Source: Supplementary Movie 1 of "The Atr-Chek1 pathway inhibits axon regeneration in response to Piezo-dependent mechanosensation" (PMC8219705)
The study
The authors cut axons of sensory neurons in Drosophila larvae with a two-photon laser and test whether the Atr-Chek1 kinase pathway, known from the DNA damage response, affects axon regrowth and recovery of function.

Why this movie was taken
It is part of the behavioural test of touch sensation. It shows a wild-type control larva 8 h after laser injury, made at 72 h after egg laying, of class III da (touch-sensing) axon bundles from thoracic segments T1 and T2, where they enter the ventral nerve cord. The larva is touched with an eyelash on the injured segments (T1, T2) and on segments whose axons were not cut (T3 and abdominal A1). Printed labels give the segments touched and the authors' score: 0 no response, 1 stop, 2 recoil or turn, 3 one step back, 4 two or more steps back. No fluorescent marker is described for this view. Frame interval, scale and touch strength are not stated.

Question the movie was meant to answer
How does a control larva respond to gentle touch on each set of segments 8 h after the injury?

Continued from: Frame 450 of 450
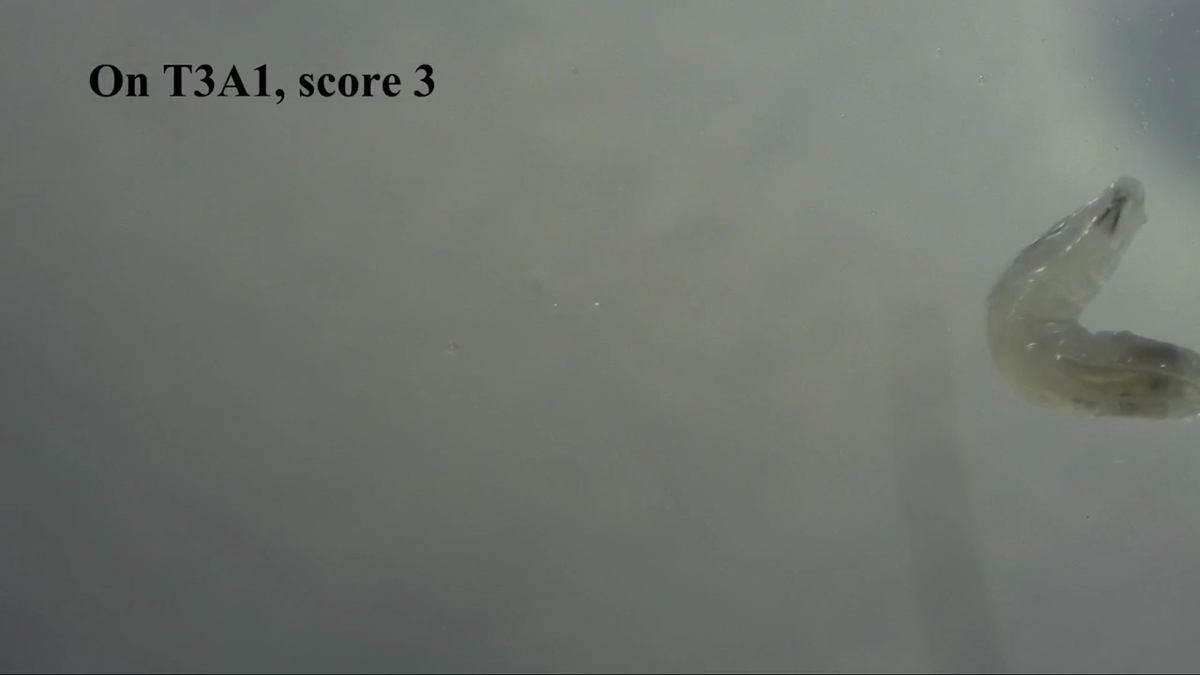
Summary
Class III da neurons sense gentle touch beneath the epidermis, and their axons carry it into the ventral nerve cord. In other work, circuits there stop forward crawling, turn the head or drive backward waves. Cutting the T1/T2 axons should silence touch from those segments while sparing T3/A1 input and the motor system.

During the T1/T2 test (frames 1 to about 241), the larva kept exploring. It pushed its head past the eyelash (frames 51-57), then bent its head sharply while the hair lay on its mouth hooks and slid off (frames 78-87). It strode forward with the hair again across its head (about frames 134-150) and continued to frame 209. It took no backward step.

During the T3/A1 test (from about frame 242), it first crept forward and paused. The hair then lay a quarter of a body length behind the head tip while the larva held still (about frames 344-361). As the hair lifted and swept forward past the head, the head pulled back by about three tenths of a body length (frames 364-376). The larva retreated again and bent into a hairpin (frames 400-437), then extended along a new heading by frame 450.

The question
The movie answers partly. Touch aimed at T1/T2 evoked no retreat, which supports the score of 0. The sharp head bend under the hair (frames 78-87) could count as a turn, and was presumably judged spontaneous; a stop is also hard to exclude, because pauses came between strides. Touch aimed at T3/A1 was followed by clear retreat, matching the score of 3, although the second retreat and turn look like more than one step.

The contrast fits loss of input from injured segments with working motor circuits. It is weakened by contact site and force. In the T1/T2 test the hair was mostly at the mouth end, and once briefly as far back as in the T3/A1 test without retreat, though blurred and perhaps lifted (frames 53-56). In the T3/A1 test the retreat came as the hair left, not while it rested there. This is one presumed animal, with no uninjured comparison and no view of its axons.

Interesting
1. The larva tolerated the hair at its mouth end in both tests (frames 152 and 322-335), although head sense organs were not the laser's target. Touch there may have been too weak, or the injury may have affected more than intended. Confidence is low. Force-calibrated touch to the head, T1/T2 and T3/A1 in sham-injured and injured larvae, with calcium imaging, would separate these.

2. The larva kept its tail still for the first part of the second T1/T2 contact, then advanced tail-first with the hair still across its head (frames 104-150). Touch did not prevent forward drive, but it may have delayed it; the pause had begun before contact. Touching at set phases of the stride would test whether crawling phase gates the response.

3. The larva held still under the T3/A1 hair and backed up only as it lifted and brushed forward, then retreated again and turned (frames 344-437). Spared T3/A1 input may act with a delay and trigger a lasting escape sequence, or hair removal or the brush over the head may be the real trigger. The order is clear; the trigger is not. A 48 h control larva in the same paper's next movie also bent into a hairpin about when the hair was lifted from T3/A1, and was scored 2. One brief optogenetic pulse to T3/A1 class III neurons could show whether that input suffices.

